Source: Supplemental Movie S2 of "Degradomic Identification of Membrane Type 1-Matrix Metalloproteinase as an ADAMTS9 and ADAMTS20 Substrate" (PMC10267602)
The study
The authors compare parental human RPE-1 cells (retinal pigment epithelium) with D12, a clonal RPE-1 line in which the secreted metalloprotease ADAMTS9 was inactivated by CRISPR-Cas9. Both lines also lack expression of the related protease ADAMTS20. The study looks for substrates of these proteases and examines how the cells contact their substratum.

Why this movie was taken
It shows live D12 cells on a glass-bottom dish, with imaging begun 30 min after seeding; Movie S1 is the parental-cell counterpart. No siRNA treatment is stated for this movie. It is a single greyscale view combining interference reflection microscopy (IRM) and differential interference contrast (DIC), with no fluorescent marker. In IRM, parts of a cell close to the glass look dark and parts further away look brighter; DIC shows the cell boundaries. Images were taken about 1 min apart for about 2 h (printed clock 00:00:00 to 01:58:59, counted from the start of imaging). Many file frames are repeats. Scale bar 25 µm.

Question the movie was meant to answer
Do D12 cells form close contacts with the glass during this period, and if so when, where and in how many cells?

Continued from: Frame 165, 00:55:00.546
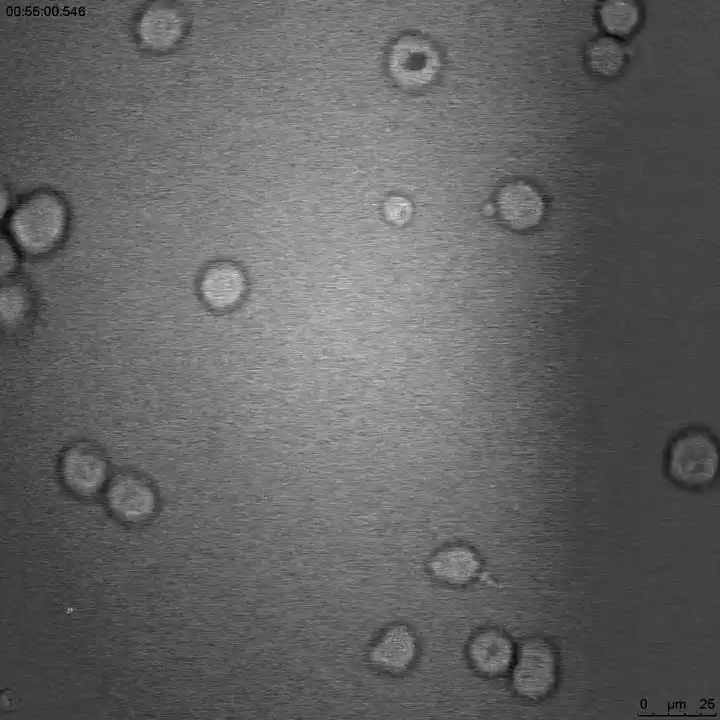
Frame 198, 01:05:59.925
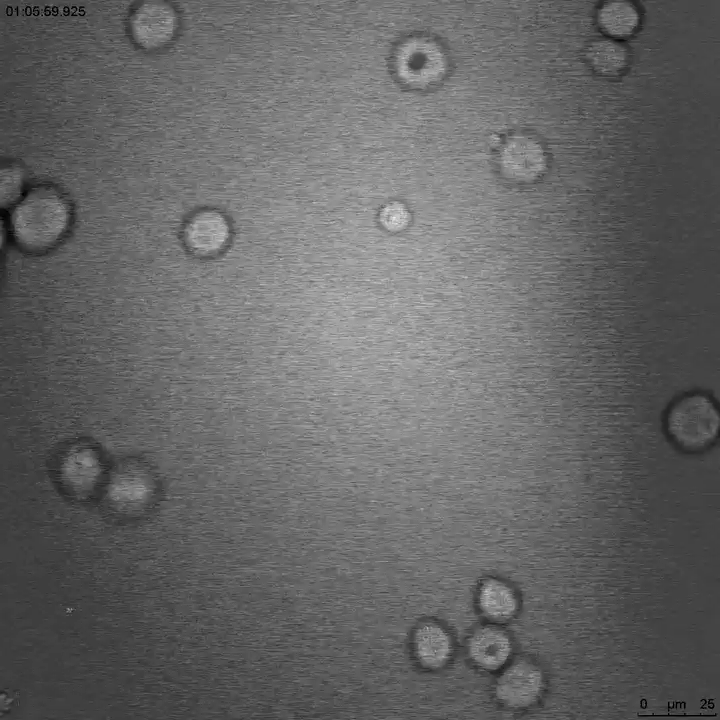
About 96 minutes after seeding, the D12 cells are associating with one another more readily than with the glass. The cell with the beaded strand moves about 18 µm in roughly seven minutes to sit against the lower anchored cell, where it rounds up and stays. Its strand faces the group at first, then lies on the side away from it as the two cells meet, and later fades from view. A shortening tether therefore probably did not pull the cell in. More likely flow carried and turned it until cell–cell adhesion caught it, although several unanchored cells drift the opposite way, so that flow must vary locally. Another cell later moves about 12 µm to lie nearly beside this group, while the anchored cell's original partner swings around it.

Still only two contacts are convincing. The upper cell's body shifts about 2 µm while its spot moves less than 1 µm, supporting a true anchor, but neither contact widens and no lamellipodium forms. The far-right cell drifts about 12 µm, mostly early, and then nearly stops without a clear contact. The left-hand pair's cell lifts out of focus again, so it had not settled.

The small cell's neighbour moves about 15 µm and its fragment about 22 µm, so the fragment was probably not caught on the glass.

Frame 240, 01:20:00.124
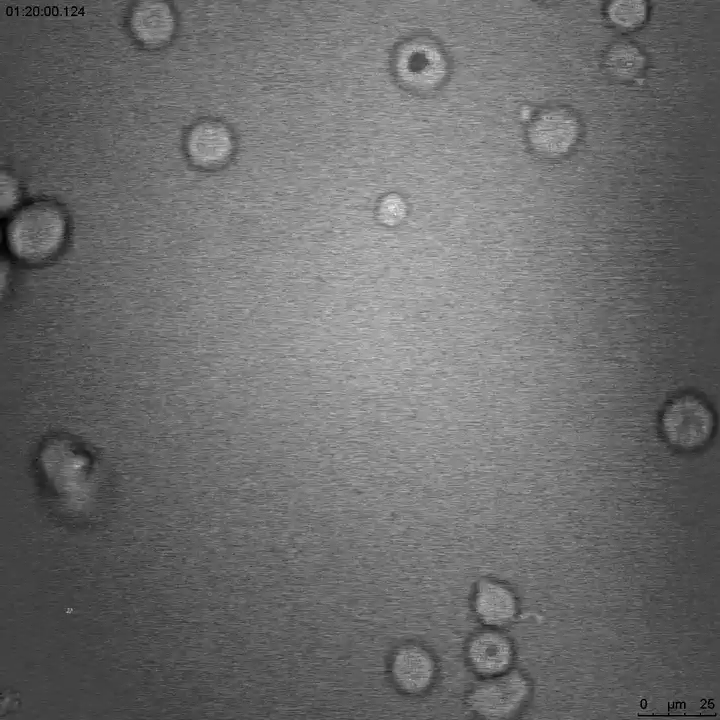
Contact with the glass is still rare in the D12 population about 110 minutes after seeding, but a third cell may now be making it. The far-right cell has moved only about 2 µm since 01:06, and from about 01:18 an irregular dark patch develops beneath its centre, where earlier there was only weak mottling. The patch is paler than the established contacts, so this membrane may lie less close to the glass, and only persistence would support adhesion. The upper cell and the lower anchored cell keep their dark contacts. The upper one is irregular again without clear net growth, and no cell extends a lamellipodium.

A lone cell drifts steadily about 28 µm, so many cells still lack a hold on the glass, but another near the upper edge scarcely moves despite its bright underside. Immobility alone therefore does not prove contact.

In the left-hand pair, the raised cell swings around its partner and now partly overlaps it, consistent with cell–cell adhesion outlasting adhesion to glass. The lower group is looser: one cell moves about 9 µm away, mostly late, while two anchored-cell neighbours turn angular without dark contacts, probably deforming rather than spreading. A thin strand on one neighbour shifts around its margin, favouring a trailing fragment or membrane thread over a tether to the group.

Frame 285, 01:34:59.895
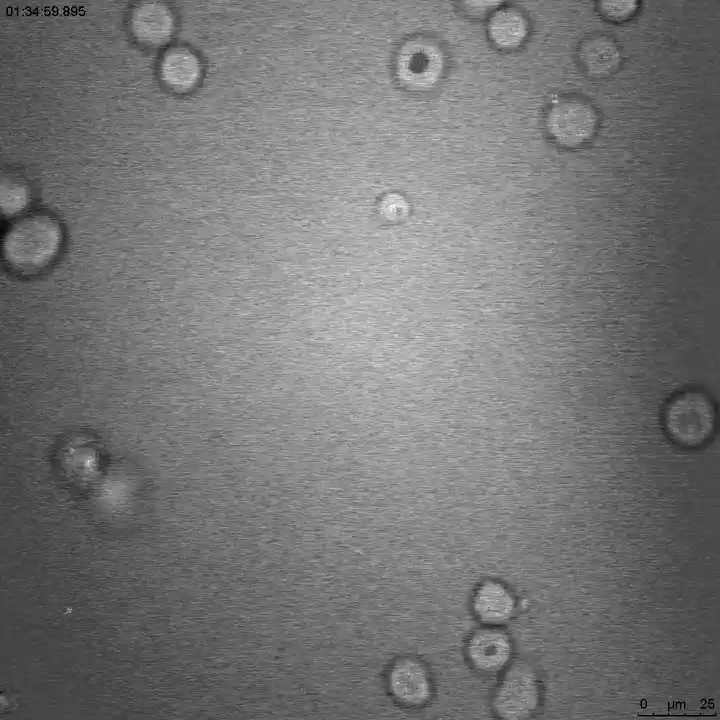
By about 125 minutes after seeding, close contact remains rare among the D12 cells but is probably no longer confined to two. The far-right cell's dark patch persists beneath its centre through the whole interval, keeping its place and irregular shape while the cell stays within about 1 µm. That persistence makes it a likely third adhesion, although it is paler than the others and poorly lit. The upper contact becomes compact again without widening, and the lower spot stays put while its neighbours shift or change shape. No cell extends a lamellipodium.

The lone drifting cell moves about 26 µm, mostly in the first half of the interval, then slows and comes to rest against the bright-undersided cell that scarcely moves. Neither shows a dark contact. Cell–cell adhesion may have caught it, although a slackening current could also explain the stop.

In the left-hand pair, the raised cell swings out beside its partner and partly back while staying out of focus, so the junction probably acts as a flexible hinge. The upper-right pair ends with a narrow gap, so its junction may be weaker. The lower group's strand shortens to a small blob, which fits a trailing thread better than a load-bearing tether.

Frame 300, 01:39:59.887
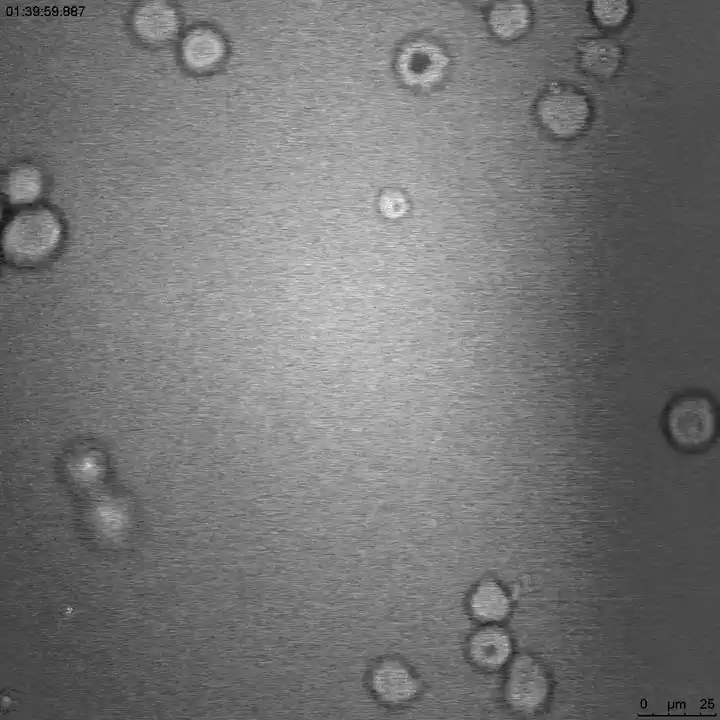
By about 130 minutes after seeding, most D12 cells still grip each other more readily than the glass. The upper cell's dark contact stays in place, slightly paler and more ragged but no larger, and the lower anchored cell keeps its spot. The far-right cell barely moves and keeps its paler patch, again favouring a third adhesion. No lamellipodium forms.

The cell that had come to rest near the upper edge swings about 10 µm around its nearly stationary neighbour, fastest in the last minute, while their spacing scarcely changes. This favours cell–cell adhesion over a mere slackening of the current. At the left edge, the large cell's neighbour pivots similarly by about 5 µm.

The left-hand pair opens out abruptly in the last minute. Both cells are now blurred, so neither seems settled. Several other unanchored cells also shift then, probably because flow changed.

The small cell's dot returns with barely 1 µm of movement, still ambiguous. The lower group's blob stretches into a strand again, fitting a flexible thread.

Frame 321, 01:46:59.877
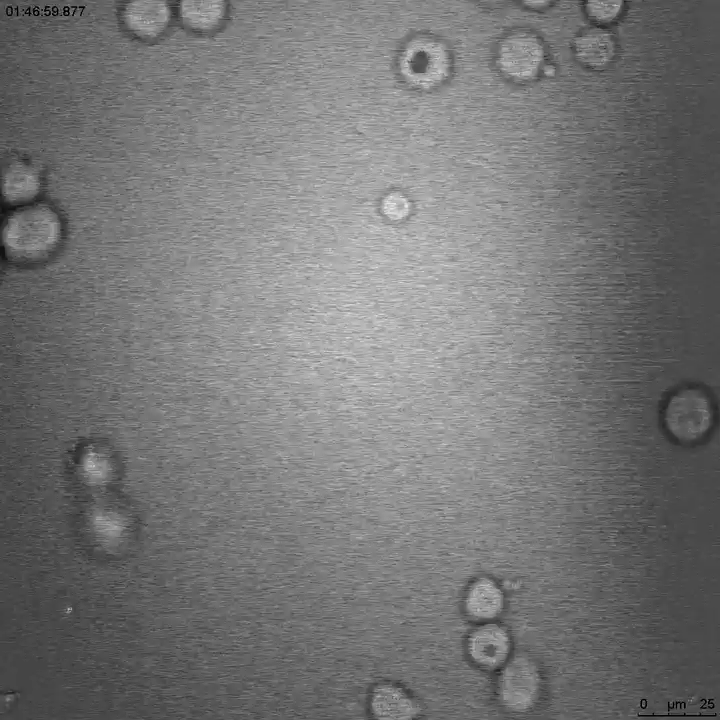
By about 137 minutes after seeding, D12 cells without a grip on the glass are still being carried in bursts, while the anchored cells hold. The small cell's larger neighbour shifts about 12 µm in the first two minutes, nearly stops, then moves another 11 µm in the last two. Its fragment passes around its margin, consistent with turning or rolling. The upper-left pair's swinging cell moves in the same phases, so the trigger is probably shared flow. The lone lower cell moves about 8 µm the opposite way in the last burst, so that flow is not uniform.

The swinging cell keeps its spacing from its partner, again favouring cell–cell adhesion. The left-hand pair remains joined and mostly blurred.

The upper contact is compact and darker again, and slightly larger at about 34 µm² against about 31 µm² shortly before. In the lower cell, the spot stays put as the body shifts about 1 µm, supporting a true anchor. The far-right cell keeps its paler patch through the bursts, which fits a hold on the glass. One lower-group neighbour becomes pear-shaped, then rounds up, so this was deformation rather than spreading.

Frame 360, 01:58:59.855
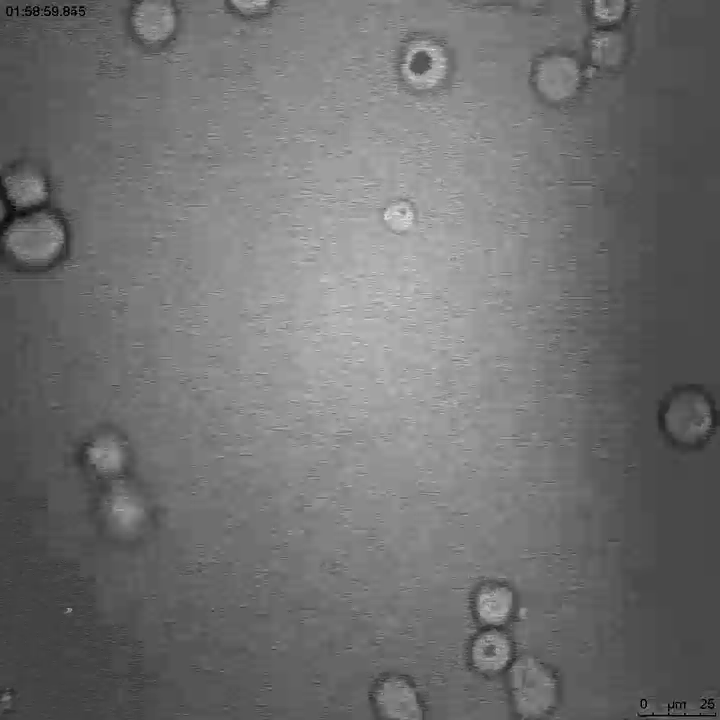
The D12 cells end the movie, about 149 minutes after seeding, with close contact confined to a few cells. The upper cell's contact is now about 35 µm², against about 20 µm² in the first 25 minutes, so adhesion has slowly extended beneath a body that stays round. The lower body shifts about 2 µm around its spot, again supporting a true anchor. The far-right cell barely moves and still carries its irregular dark patch, clearest when better lit; it is paler than the other two contacts but has kept its place since about 01:18, so it is probably a third, late adhesion. No cell has formed a lamellipodium, so attachment begins, and can enlarge, without maturing into spreading. This movie alone cannot assign that to ADAMTS9 loss.

The small cell jumps about 4 µm in two minutes, so any tether is loose.

The upper-left pair separates steadily as one cell moves about 16 µm away; I overstated their cell–cell adhesion, which was weak or only transient. Meanwhile, the fragment-bearing cell meets the upper-right pair and swings around one member with its fragment between them, possibly as a sticky bridge.

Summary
RPE-1 cells generally anchor by binding surface matrix through integrins, then spread by actin-driven protrusion. In this movie D12 cells barely get past anchoring. At clock 00:00 (30 min after seeding), two of roughly 20 rounded cells already have dark IRM spots under their centres. Both cells resist the drift that carries others tens of micrometres, with clear examples by 00:09, so the spots are probably true contacts.

The contacts change slowly. The upper one enlarges from about 20 to 35 µm², most quickly between about 00:27 and 00:50, beneath a body that stays round; the lower stays near 10–12 µm². Against a stationary speck, each creeps about 3 µm in two hours, in different directions, so neither is strictly fixed and stage drift is not the cause. The far-right cell drifts until about 01:02, nearly stops, and from about 01:18 keeps an irregular, paler dark patch of roughly 28 µm². It is probably a third, late contact. No lamellipodium appears.

Other candidates, such as the upper-right mark at 00:41, fade or travel with the cell. Unanchored cells drift, turn and meet. The left-hand pair stays joined although one or both cells blur, probably lifting off the glass (00:47 to the end), while the upper-left pair separates.

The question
Some D12 cells probably do form close contacts. Two of about 15–20 in view have one compact spot near the cell's centre throughout, from 00:00:00 to 01:59; these arose before imaging, so their onset is not seen. A third, at the far right, probably forms during the movie at about 01:18 and lasts to the end, but its contrast is weaker and its lighting poor. All other undersides lack a lasting contact.

The movie answers the question partly. Close contact is rare, can begin late and enlarge slowly, and does not lead to spreading by about 149 min after seeding. In the parental movie, by eye about half or more of the cells already have dark contacts at the first frame, several broad and irregular with extended edges, and a round cell gains one later. Compact spots under round cells also occur there, so the spot itself is not peculiar to D12. This movie cannot fully exclude interference from a curved underside, measure adhesion strength, or assign the difference to ADAMTS9 loss from one field per line without rescue cells.

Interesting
1. *Holding without close contact.* The small cell and the upper-left bright-undersided cell move little while others drift. In other cell types a hyaluronan coat can bind cells to a surface while keeping the membrane micrometres away, and must be modified or removed before integrins take over [PMC7312511]. An uncleaved hyaluronan–versican coat might do the same here. Low confidence; local flow could differ. Test with hyaluronidase, versican knockdown, tracer beads and multi-wavelength IRM.

2. *Anchoring uncoupled from spreading.* Two cells hold for two hours without lamellipodia, yet one contact grows by about three quarters and both creep. Integrin signalling to actin may be weak, or the contacts may turn over and extend without maturing. Stalled spreading is well supported; the mechanism is a guess, and poor viability is an alternative. Test with a viability dye, paxillin and actin imaging, integrin activation, fibronectin coating and ADAMTS9 rescue.

3. *Cells hold each other variably.* The left-hand pair hinges without separating, while another pair parts; one attached fragment may bridge cells at the end. Cadherins or sticky coat material could explain this. Moderate confidence in adhesion, low in the molecules. Test with calcium chelation, cadherin blocking, hyaluronidase and membrane labelling.

